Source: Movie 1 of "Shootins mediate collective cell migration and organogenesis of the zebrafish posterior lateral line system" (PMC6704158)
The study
Shootin1 is a cytoplasmic protein known mainly from work on neurons. The authors study shootin family proteins of zebrafish, using cultured cells for protein dynamics and zebrafish embryos, including mutants, for the posterior lateral line, a sensory system of the trunk and tail.

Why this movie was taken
Speckle imaging of actin is technically difficult in living embryos, so the authors used XTC fibroblasts, a Xenopus laevis cell line with large, thin lamellipodia. The cells co-express mRFP-actin (red, labels actin) and zebrafish shootin1 fused to AcGFP (green), and are imaged by fluorescent speckle microscopy, in which small bright spots of labelled protein can be followed over time. Three labelled panels show the same field: mRFP-actin (left), AcGFP-shootin1 (middle) and the merge (right). Images were taken every 5 s at 28 °C. There is no printed clock or scale bar in the frames seen.

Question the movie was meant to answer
How do shootin1 speckles behave over time near the cell edge, and how does this compare with the actin speckles?

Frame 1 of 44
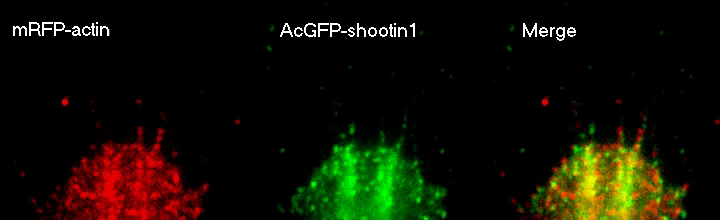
We are looking at the protruding edge of an XTC fibroblast, where actin normally polymerises against the membrane while the filament network is carried back toward the cell body. This retrograde flow is driven by polymerisation pushing on the membrane and, deeper in, by myosin II. Sparse mRFP-actin subunits built into the network act as tracers of it. In neurons, shootin1 is known to work as a clutch component, coupling flowing actin, via cortactin, to the adhesion molecule L1-CAM, so that flow is converted into traction [PMC6080949]. The movie asks whether zebrafish shootin1 engages the network here: speckles riding with actin would indicate binding to it, stationary ones anchorage to something fixed, while freely diffusing molecules would mostly blur.

At this moment the edge bears several thin, filopodium-like spikes containing actin and some shootin1. Behind it, both proteins are concentrated in two bands running back from the edge, probably actin bundles or thicker cytoplasm. Shootin1 also forms discrete puncta out to the margin, suggesting that part of the pool is bound or clustered. Its overlap with actin is only partial, as expected if each label marks a different sparse set of sites, but the two channels also appear offset sideways by roughly a speckle's width, so the merge probably understates it. Overlap alone cannot prove binding, and one frame cannot reveal flow; the test is whether the speckles move together.

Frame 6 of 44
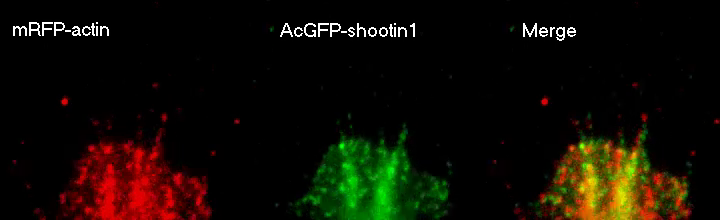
Shootin1 is behaving like a passenger on the actin network, in the thin spikes and in the sheet behind them. Over these 25 s its puncta in the left pair of spikes step toward the cell body from one image to the next, while others appear farther out and follow the same path. Because free molecules would wander or blur, and anchored ones would stay put, this directed motion favours binding to actin, directly or through a partner.

An actin speckle in the right-hand spike also travels rearward, as expected if subunits join at the tip and the bundle slides back. The spikes persist and the dense front scarcely moves, so tip assembly is probably roughly balancing rearward flow.

Behind the edge, individual puncta are crowded, but the shootin1 pattern as a whole shifts toward the cell body with each image, at roughly 85–90% of the actin pattern's pace. Much of the punctate shootin1 in the sheet is therefore probably carried by the flowing network too. The slight lag could mean some slippage, or that unbound protein dilutes the shift. Shootin1 also comes to line more of the right-hand spike.

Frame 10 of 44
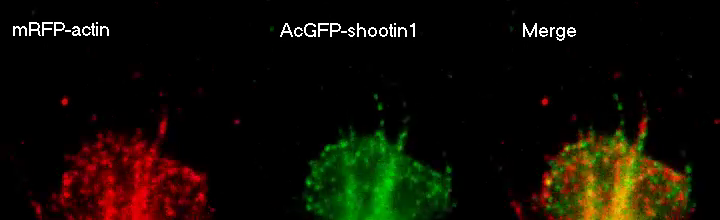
The cell edge has switched from roughly holding its position to protruding. Over these 20 s the sheet advances between the spikes, spreads along its left flank and fills the notch beside the right-hand spike, gaining about an eighth in labelled area. Meanwhile, actin speckles inside the sheet keep moving toward the cell body. Membrane moving out while the network moves in suggests that polymerisation at the edge now outpaces retrograde flow. Flow slows only slightly, too little to account for the advance, so assembly itself has probably quickened. The right-hand spike's actin speckle also slides rearward, and labelled actin then appears on its distal side, consistent with continuing tip assembly.

Shootin1 puncta occupy the newly formed margin, so some of the protein probably joins young network soon after it assembles. A row of puncta also appears far out along the middle spike, where little labelled actin is visible; sparse actin labelling could explain that, or the spike may have lengthened or come into focus. Once visible, these puncta step steadily toward the cell body, at about the pace of an outer actin speckle in the neighbouring right-hand spike, as co-transport predicts. Within the sheet, the shootin1 pattern again shifts rearward together with actin's, a little more slowly.

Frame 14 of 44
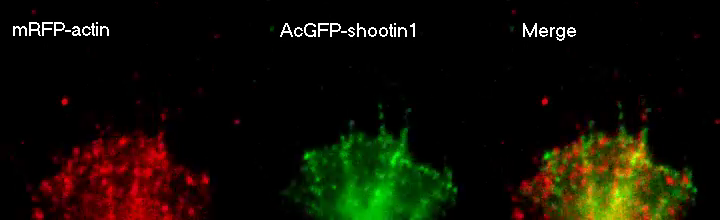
The cell is now spreading mainly sideways. Its left flank broadens most, where a sparse fringe fills with actin speckles over these 15 s while the central front advances little. Actin in the left flank flows rearward only about half as fast as in the central sheet, so weaker flow probably helps this side to spread; faster polymerisation there may contribute too. Much of the new left flank carries plentiful labelled actin but only faint shootin1, roughly two thirds as much relative to actin as in the central sheet. Shootin1 therefore does not simply mirror actin density; it may join later or bind only some filaments.

In the right-hand spike, the actin speckle continues rearward and reaches the sheet at its base. The outer shootin1 puncta of the middle spike keep shifting toward the cell body as a row, at a similar pace. This supports transport with the bundle, but no new punctum appears beyond them, so the spike may instead be shortening.

The two inner bands soften in the shootin1 channel, although actin still marks them, perhaps because bound shootin1 redistributes or the cell's thickness changes. Both patterns continue to drift rearward through the sheet.

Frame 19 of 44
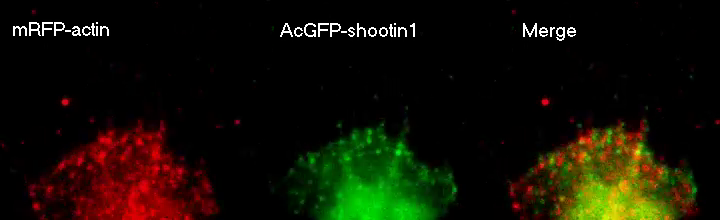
The advancing sheet is overtaking the bases of its spikes. Over these 25 s the middle spike's row of shootin1 puncta steps rearward and meets the creeping front. Well beyond it, a faint new shootin1 punctum appears and moves inward along the same path at a similar pace, so a thin spike probably persists with less shootin1, rather than being wholly absorbed. Reduced loading or a shift of focus could explain its dimming.

At the base of the right-hand spike, a bright actin patch moves gradually into the sheet while labelled actin reappears distally. Shootin1 overlaps this patch and shifts rearward with it, and across the central sheet the two patterns now move inward at nearly the same speed.

A bright shootin1 punctum on the left shoulder also travels inward, at roughly the slower pace of the actin in that flank, while dimming. That fits a cluster riding the local network and losing molecules, or bleaching, better than one anchored to the substrate. The left flank itself has stopped gaining much area.

New puncta line the front. Farther back, shootin1 becomes a broad, diffuse glow, consistent with thicker cytoplasm or an unbound pool.

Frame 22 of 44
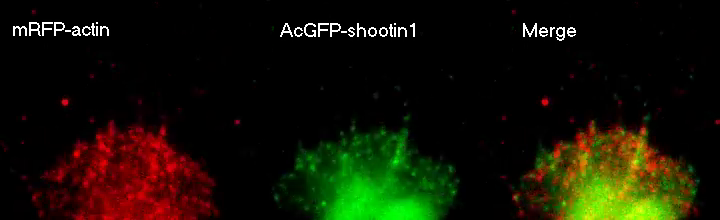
The cell is rebuilding its left spike while retrograde flow continues beneath the front. Over these 15 s, a short actin projection appears at the left of the front, where a left spike stood before, and shootin1 then joins its tip. Local actin bundling has probably restarted there, perhaps on the remains of the older bundle.

Behind the two flanking spikes, actin and shootin1 lie in narrow, overlapping streaks, suggesting that the spikes have roots in the lamellipodium. At the right-hand root, the shared patch stretches and drifts toward the cell body, although its changing shape makes its own speed uncertain. The surrounding sheet gives firmer evidence: its actin and shootin1 patterns both shift rearward with every image, shootin1 at about 85% of actin's rate.

The notch beside the right-hand spike fills a little with labelled actin, while shootin1 reaches new margin on the left shoulder. The central front barely advances, so assembly and rearward flow are again probably near balance there.

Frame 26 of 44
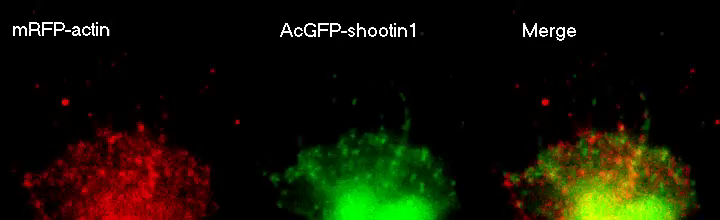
The cell's spikes are now going separate ways. Over these 15 s the actin speckle at the base of the right-hand spike slides rearward and dims, while shootin1 comes to line a longer, curved stretch of the spike outside the sheet. Fresh actin speckles then appear farther out in the same spike and also step inward. Tip growth with shootin1 joining new filaments would explain this, as would a flexible spike settling into focus. An even more distant shootin1 streak flares and fades within seconds, which favours caution.

The rebuilt projection at the left of the front stops growing, and its actin sinks into the margin, so assembly there probably no longer keeps up with retrograde flow. A bright actin speckle instead appears at the base of the middle spike, suggesting renewed assembly there.

At the right-hand root, shootin1 falls by about half while the actin streak weakens less. Shootin1 may leave filaments before they disassemble, although bleaching or focus could contribute. The left flank has nearly stopped spreading, but shootin1 there, faint relative to actin when the flank formed, has now caught up, as expected if it joins that network after it assembles.

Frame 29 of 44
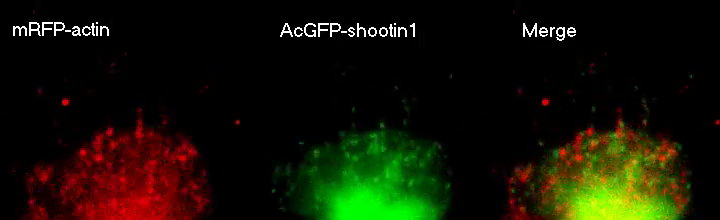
The middle spike is loading with labelled actin again. Over these 15 s its basal speckle moves slightly toward the cell body, and a short actin streak then fills the stretch beyond it, mostly within the last 5 s. This supports the renewed assembly suggested earlier, although a spike settling into focus could also look this sudden. Shootin1 in that spike is a small punctum near the base that also steps inward, rather than lining the new actin, so it again fails to track actin density.

The left spike's shootin1 punctum and the right-hand spike's actin speckle both shift rearward by similar distances. They lie in different bundles, but similar speeds are what binding to the flowing network predicts. In the central sheet the actin flow has slowed to about 60% of its starting rate, and shootin1 has slowed with it, which ties the two more closely than direction alone.

The right-hand spike's long shootin1 line resolves into faint puncta that step rearward, so loading at its tip has probably become sparser. Shootin1 at the left flank pulls in slightly while actin there barely moves, so spreading is paused. The right-hand root keeps losing shootin1 while its actin streak roughly holds.

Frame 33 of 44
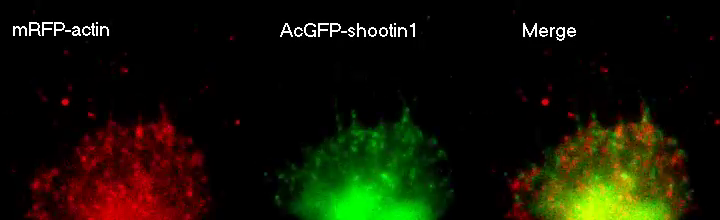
The cell resumes protruding between the middle and right-hand spikes, while its actin network keeps moving inward. Over these 20 s the front advances around the right-hand spike's base, most of it late in the interval, as the middle spike's bright actin speckle steps steadily into the sheet to meet it. Opposite movements of membrane and network a short distance apart again point to polymerisation at the edge outpacing retrograde flow. In the central sheet that flow is now little more than half its initial rate, and the actin and shootin1 patterns move inward equally fast. Only faint actin follows beyond the middle speckle, so the renewed assembly I proposed there was probably a brief pulse.

The right-hand spike regains shootin1, first as separate puncta, then as a line concentrated near its base; labelled actin becomes obvious slightly later. Sparse actin labelling or focus could produce that order, so it does not show that shootin1 arrives first. The left spike also carries a shootin1 punctum moving rearward with faint actin, and a thin shootin1 line appears still farther left, probably another spike. The brighter middle actin has little shootin1: shootin1 still does not scale with actin, even among neighbouring bundles.

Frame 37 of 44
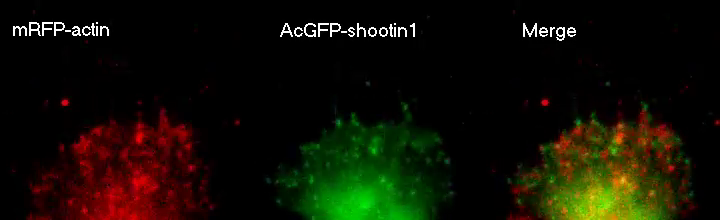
The cell's front gives its clearest pair of individual speckles moving together inside the sheet. Over these 15 s the middle spike's actin speckle keeps moving into the lamellipodium, and a neighbouring shootin1 punctum, slightly deeper, shifts rearward by a similar distance, while the wider patterns flow inward at matching rates. The two stay close without fully overlapping, as expected if sparse labels mark different sites on one moving network, though the sideways offset between channels exaggerates their separation.

Shootin1 puncta near the right-hand spike's tip also step back toward the cell. At its base, shootin1 falls by nearly half while actin remains, suggesting that binding is reversible, although bleaching or focus may contribute because the deeper shootin1 glow dims too. At far left, the thin shootin1 line already present gives way to a basal punctum, probably a short-lived or briefly focused spike.

Meanwhile the left shoulder advances slightly with an actin-rich margin, so edge assembly there probably still exceeds retrograde flow.

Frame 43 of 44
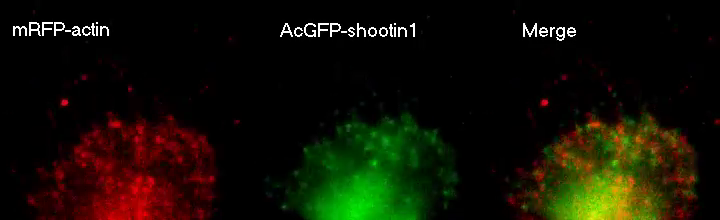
The cell is becoming a broader sheet that overtakes the bases of its spikes. Over these 30 s the middle and right-hand spikes' actin shortens first, while the right shoulder spreads outward, gaining about a third in area, and fills with actin and shootin1 puncta. Spike assembly has probably fallen below retrograde flow, while polymerisation along the shoulder exceeds it. Far out along the middle spike's path, however, a faint shootin1 punctum appears and steps inward, so that spike probably persists as a thin, sparsely labelled bundle.

The middle spike's bright actin speckle steps inward once more, then is lost within about 5 s, before reaching the cell body. Its filaments may have disassembled, since about a third of newly assembled lamellipodial actin lasts less than 10 s in other work [PMC2654150], but blur or focus could hide it. The neighbouring shootin1 punctum outlives it and continues rearward throughout, so some shootin1 stays attached long enough to be carried well into the sheet.

Shootin1 lingers longer in the right-hand spike, even thickening at its base midway, before shrinking to a stub, so shootin1 does not always leave before actin. A new actin patch at the left of the front carries little shootin1.

Overall, shootin1 moves rearward with actin in spikes and sheet, though its distribution is selective. Co-movement alone cannot show that it transmits force to adhesions.

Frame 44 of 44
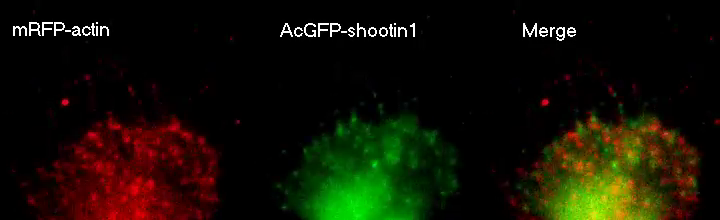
The cell's edge is still assembling actin at both shoulders, while thin spikes reach beyond it. Over these 5 s labelled actin thickens at the right shoulder and in a patch on the left one. At the left of the front, an actin patch shifts slightly inward while the tip beyond it holds, as expected if tip assembly balances retrograde flow there.

Beyond the front, faint actin spots and a short row of shootin1 puncta mark the middle spike, and its outermost actin and shootin1 speckles both edge inward. Such sparse labelling suggests a thin bundle that is still flowing, though focus limits what can be followed.

Behind it, the middle spike's actin root loses much of its streak and becomes a broader haze, with a diffuse shootin1 patch between it and the right-hand root. The bundle may be splaying into the sheet with shootin1 still attached, but blur or a thicker sheet would look similar. Many speckles change brightness in this one step; across the sheet, both patterns still shift toward the cell body, consistent with the flow seen before.

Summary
At this XTC cell edge, the actin network moves rearward throughout while actin probably polymerises against the membrane, so the edge advances where assembly outpaces flow. Sparse mRFP-actin traces the network, and shootin1 puncta show where some of that protein is bound or clustered. Three images are repeats (frames 12, 24 and 36), so the 44 frames cover about 200 s.

From 0 to 25 s the front held nearly still while both proteins flowed rearward in spikes and sheet. By 45 s the sheet was protruding, and outer shootin1 puncta were moving in along the middle spike. The left flank spread by 60 s, and the sheet was overtaking spike bases by 85 s. Spikes faded and reloaded unevenly between 100 and 150 s, while flow slowed to little more than half its initial rate. From 150 to 165 s a middle-spike actin speckle and a neighbouring shootin1 punctum moved into the sheet together. By 200 s the labelled sheet was about 60% larger, with actin-rich shoulders and thin spikes remaining. The diffuse shootin1 glow deeper in the cell rose until about 125 s, then fell back near its starting level, probably reflecting thickness, unbound protein or focus.

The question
Near the edge, shootin1 speckles move toward the cell body together with actin, in the spikes and throughout the sheet. Over the whole movie the central shootin1 pattern moves at about 85–90% of actin's pace; in the left flank the two are equal. Both slow together, from frames 1–6 to frames 29–43. About four fifths of the shootin1 puncta that could be followed for at least five images moved clearly rearward, much as for actin; around one in seven stayed nearly still, and hardly any moved outward. One bright punctum moved inward from frame 33 to the end, about 50 s. This strongly favours shootin1 binding to the flowing network, directly or through a partner, as reported for mammalian shootin1b in dendritic cells [PMC12533206]. Crowding, bleaching and focus still limit lifetimes, and without a scale bar speeds are only relative. Co-movement cannot show direct binding or force transmission.

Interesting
1. Shootin1 does not scale with actin. The new left flank (frame 14) and the middle spike (frame 33) carried little shootin1, while neighbouring structures had more; the flank caught up by frame 26. Shootin1 may prefer certain filaments, partners or network ages. Moderately sure, because both labels are sparse. Test: label all filaments, mark cortactin, and compare shootin1 mutants lacking actin-network binding.

2. Shootin1 and actin signals separate over time. Shootin1 faded at the right-hand spike's base while actin stayed (frames 33–37), but later lingered there as actin shortened, and a sheet punctum outlived its actin neighbour. Binding may be reversible, with turnover differing from actin's. Low confidence, given bleaching and focus. Test: single-molecule lifetimes at several exposure intervals, with filaments stabilised by jasplakinolide.

3. Retrograde flow slowed to little more than half while the cell kept spreading. Weaker myosin pull, more adhesion or slower assembly could each do this, and nothing here shows that shootin1 is the cause. The slowing is clear, its cause unknown. Test: image myosin II and adhesions, and compare flow in cells with and without shootin1.

